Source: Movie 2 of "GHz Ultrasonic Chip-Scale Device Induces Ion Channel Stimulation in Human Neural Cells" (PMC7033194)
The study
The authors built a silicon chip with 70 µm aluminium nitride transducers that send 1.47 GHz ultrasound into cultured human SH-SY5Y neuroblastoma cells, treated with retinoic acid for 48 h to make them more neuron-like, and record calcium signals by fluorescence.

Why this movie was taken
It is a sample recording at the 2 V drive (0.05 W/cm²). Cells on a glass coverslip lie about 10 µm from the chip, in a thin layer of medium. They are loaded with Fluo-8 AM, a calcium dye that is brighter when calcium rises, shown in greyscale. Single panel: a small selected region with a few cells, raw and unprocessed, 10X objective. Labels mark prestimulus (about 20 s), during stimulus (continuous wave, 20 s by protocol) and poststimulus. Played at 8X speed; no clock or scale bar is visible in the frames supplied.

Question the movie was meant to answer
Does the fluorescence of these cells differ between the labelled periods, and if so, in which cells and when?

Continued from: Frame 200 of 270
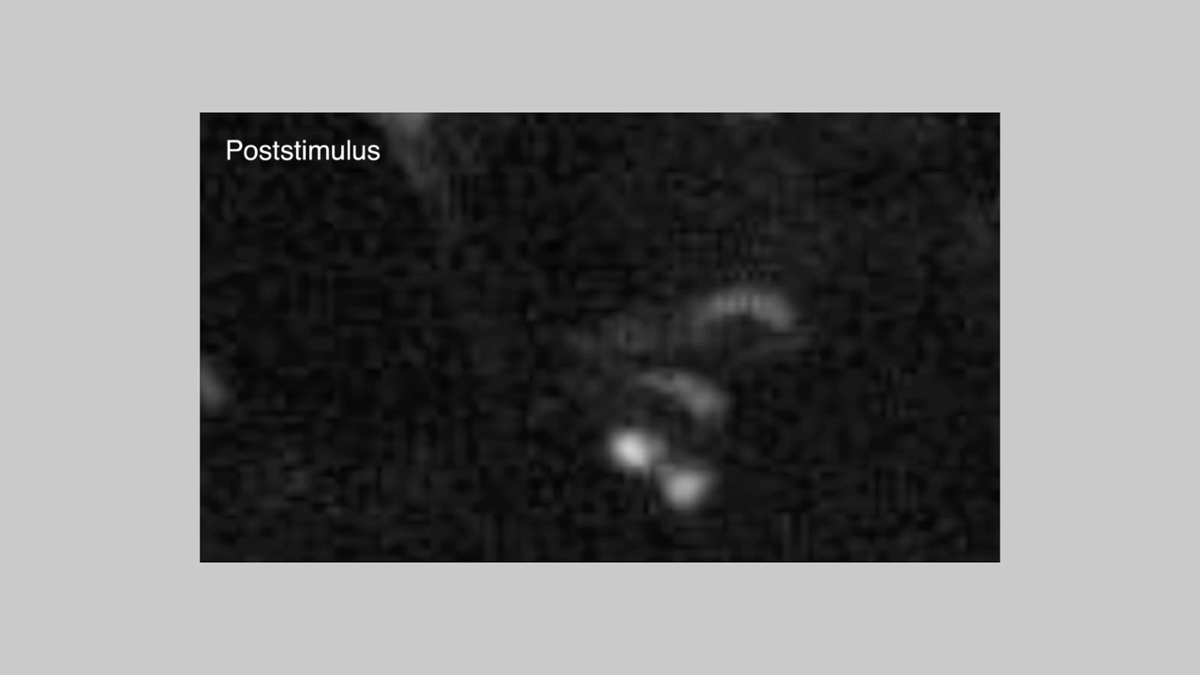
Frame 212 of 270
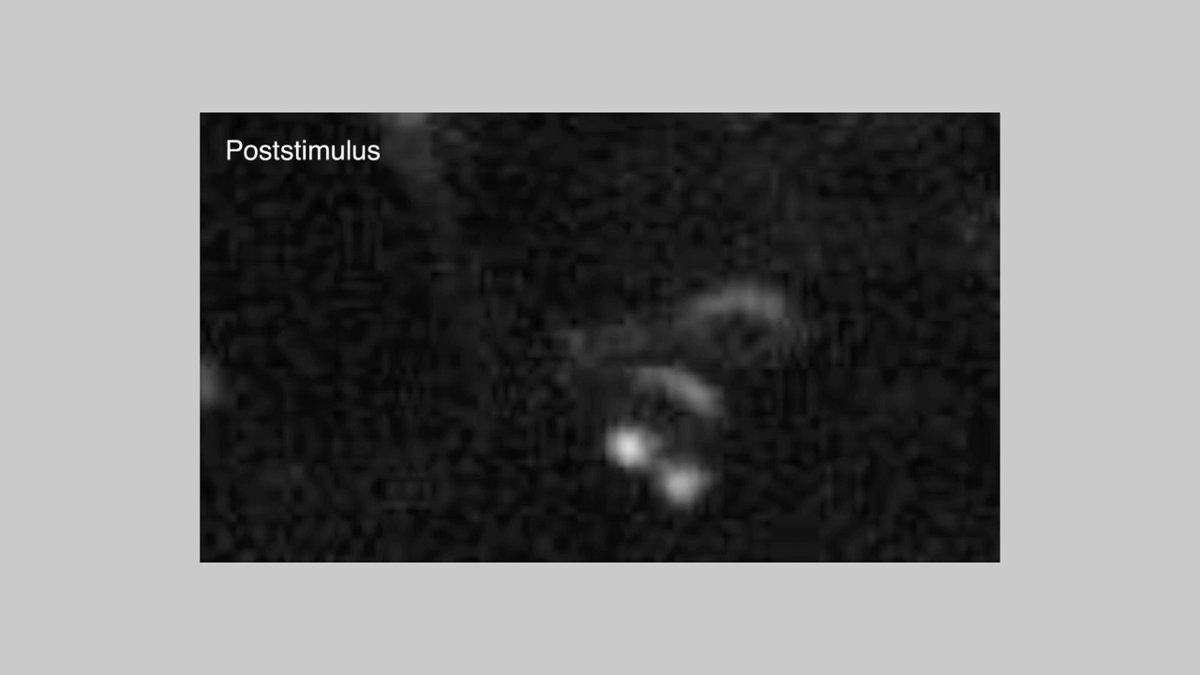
The thin curved cell next to the touching pair keeps raising its calcium, then levels off near its peak. Its Fluo-8 signal gains roughly another 20% over these 3 to 4 s and ends at about twice its level before the rise, the climb slowing as it goes. Entry or store release is probably coming into balance with removal by SERCA and the plasma-membrane pumps. Store-operated entry could hold such a level, as could continued IP3-receptor release; in SH-SY5Y cells enriched for the neuron-like type, 9-cis-retinoic acid reduces store-operated entry (PMC3776921, PMC6400879), so entry by this route may be weak here. A lasting change in shape or focus is not yet excluded.

A second spot brightens in the same seconds: the far end of the faint cytoplasm beside the arched cell, beyond the curved cell's trailing end. It rises by more than half of its faint starting level, with only a weak bridge between. It may be the tip of a process of the same cell, which the calcium signal reaches late, or a neighbour responding alongside; its start is too noisy to tell. The pair and the arched cell show no matching rise.

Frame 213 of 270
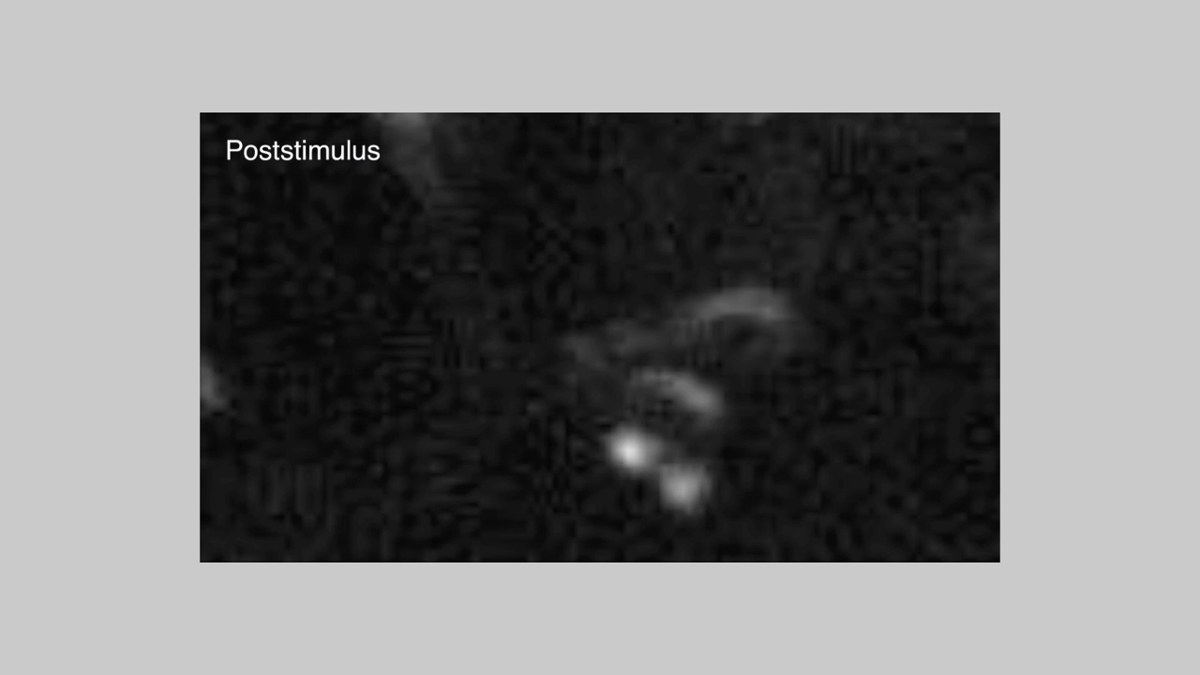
The curved cell still holds its raised Fluo-8 signal, and no cell starts a new calcium rise or a decay in this single step of about 0.3 s on my earlier timing. Its signal looks slightly broader and softer, as does the less bright cell of the pair, but the pair and the curved cell also shift together by a small amount. Separate cells would not crawl in step this fast, so a small stage movement or compression refresh is the likelier cause, and I would not read the softening as calcium removal.

The brightened spot at the far end of the faint cytoplasm stays visible, while the cytoplasm between it and the arched cell only looks smoother, so one step says nothing about whether calcium is passing between them. SERCA and membrane pumps usually take seconds to clear a sustained rise, so this step cannot show whether the apparent plateau is ending. Nor does it rule out a lasting shape or focus change behind the curved cell's signal.

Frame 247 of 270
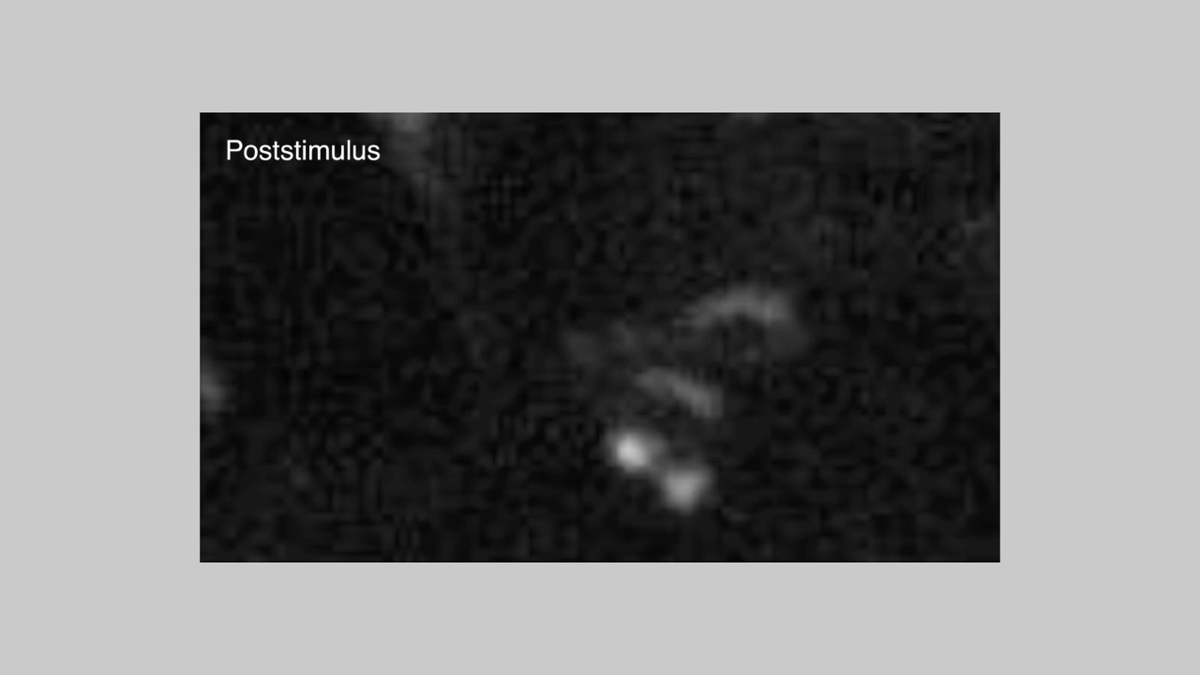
The curved cell passes its calcium peak and begins to recover, so its signal looks like a transient. It peaks within a second or so, stays within a tenth of that peak until about frame 230, then fades steadily; by frame 247 it has lost only about a third of its rise. The spot at the far end of the faint cytoplasm peaks at about the same time and fades too, which fits a process of the same cell or a coupled neighbour. The curved cell keeps its position and outline, and the pair and the arched cell lose only about 5% over the same interval, the slow decline they already had. A lasting shape change, shared bleaching or focus drift therefore cannot account for the curved cell's larger fall.

A fall over seconds fits release or entry weakening while SERCA, the plasma-membrane pumps and probably sodium–calcium exchange clear the ion; IP3-receptor closure is one possible cause. The rise, peak and partial fall have lasted nearly 20 s. Starting so late, the event could be a delayed ultrasound response or spontaneous activity, and this movie alone cannot decide.

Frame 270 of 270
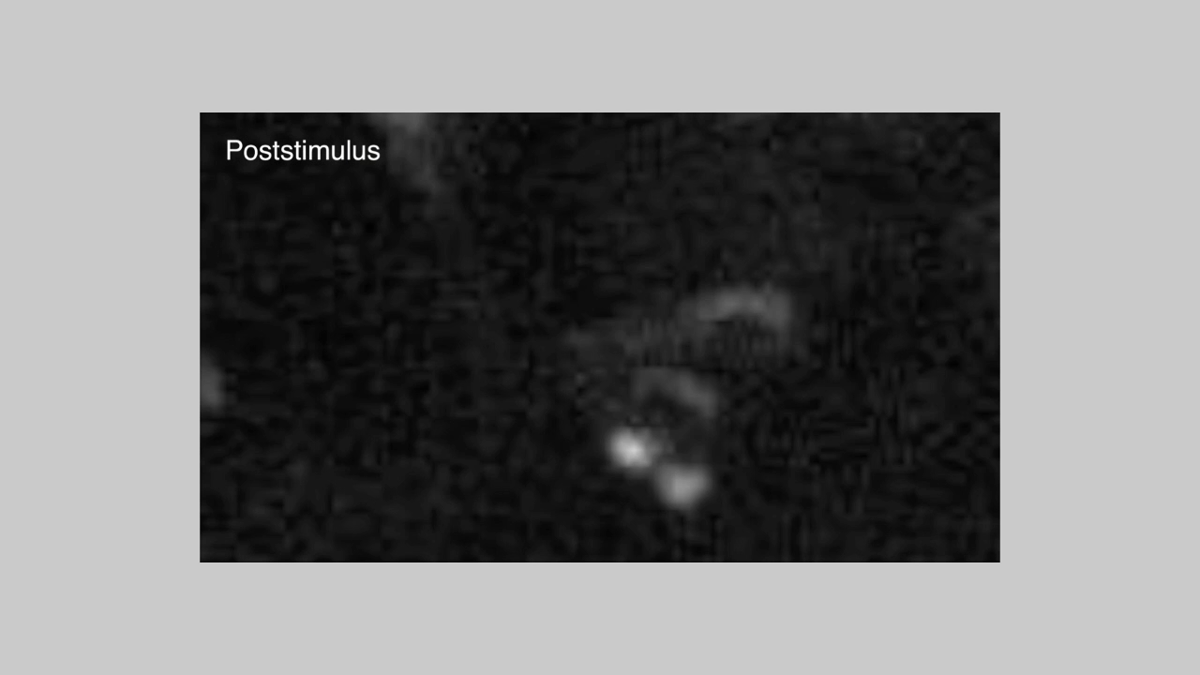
The curved cell keeps lowering its cytosolic calcium but has not finished when the recording ends. Its Fluo-8 signal passes half of its rise at about frame 258 and still keeps about a third of it in the last frames, while its position and outline stay the same. The spot at the far end of the faint cytoplasm fades alongside and also ends above its starting level. The pair and the arched cell dim by a few percent at most, so the fade is specific to the structures that rose.

The decline from about frame 230 has lasted some 12 s. Such a slow fall probably means that SERCA and plasma-membrane removal only modestly outpace some remaining entry or store release.

Overall, no cell shows a transient in prestimulus or during the labelled stimulus; the curved cell, with the spot beyond it, makes the one clear calcium-like event, late in poststimulus. From the first frame to the last, the pair loses about a third of its signal and the arched cell about a quarter. The pair's loss began before the stimulus and is most simply bleaching or dye leakage. One delayed event, without a sham recording or repeated stimulation, cannot separate an ultrasound response from spontaneous activity.

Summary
SH-SY5Y cells keep cytosolic calcium low by balancing leak and store release against SERCA uptake and plasma-membrane extrusion; Fluo-8 reports when that balance shifts. Times here assume about 0.3 s per frame: 0.28 s if 72 frames are 20 s, 0.33 s if the file plays at 24 frames per second at 8X.

No cell shows a transient in prestimulus (frames 1–72) or the labelled stimulus (frames 73–97, 7–8 s). About 25 s after the poststimulus label, a thin curved cell or thick process beside the compact pair began to brighten (frame 183). Its signal rose over about 6 s, sweeping from one end to the other in about 1 s, peaked near frame 216 at about twice its earlier level, and had fallen by only two thirds of its rise at the end. A spot at the far end of the nearby faint cytoplasm rose and fell with it, probably a process of the same cell or a neighbour. The pair dimmed from the first frame, losing about a third overall, and the arched cell lost about a quarter, mostly after the stimulus label. Bleaching or dye loss explains the pair best; focus drift may add to the arched cell's fall.

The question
The movie answers this partly. The curved cell and the spot beyond it are clearly brighter late in poststimulus than in either earlier period. During the labelled stimulus the curved cell averages perhaps 5–8% above late prestimulus, and about 10% just after, which is barely beyond noise and possibly focus. The pair and arched cell show no rise in any period.

The movie does not show that ultrasound caused the change, as the main rise began well after the label ended, with no sham or repeat. The label is too short for the 20 s protocol; across the paper's movies labels last about 24 or 48 frames, so they may be rounded and the true delay is uncertain by several seconds. In the paper's other recordings, single cells at 5 V also make slow, late transients, while the gentamicin field shows only dimming of roughly a quarter. Gentamicin blocks some mechanosensitive channels, so this fits a mechanical trigger, but they are different fields and cells. A further rise could be hidden by display saturation in the brightest cell.

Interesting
1. The curved cell responded late while its bright neighbours did not. It may express different channels or have fuller stores, or be spontaneously active. I am sure of the brightening, unsure of the trigger. In cortical neurons focused ultrasound raises calcium after about 0.2 s (PMC8789820), far sooner than here, so a direct channel opening is a poor fit for the main rise unless something slow follows it. Repeated sham and ultrasound trials on the same cells would test this, followed by calcium-free medium and SERCA block with thapsigargin to separate entry from store release.

2. The signal lasted over 25 s and had not fully returned. Cortical neurons deformed by a pipette make calcium plateaus of about 40 s that spread into neurites and neighbours (PMC10673841), a similar time scale. Store-operated entry could sustain it, but 9-cis-retinoic acid reduces that entry in neuron-type SH-SY5Y cells (PMC3776921). I am fairly sure of the time course, not of the source. A longer recording with store-operated, L-type or gap-junction blockers would show what sustains it and whether the far spot is coupled.

3. The compact pair started very bright and dimmed throughout while never flashing. These could be recently divided, rounded or unhealthy cells with abnormal calcium or heavy, leaky dye loading. I have low confidence in any of these. A ratiometric dye, a viability stain and brightfield imaging would separate them; unstimulated illumination would measure bleaching.

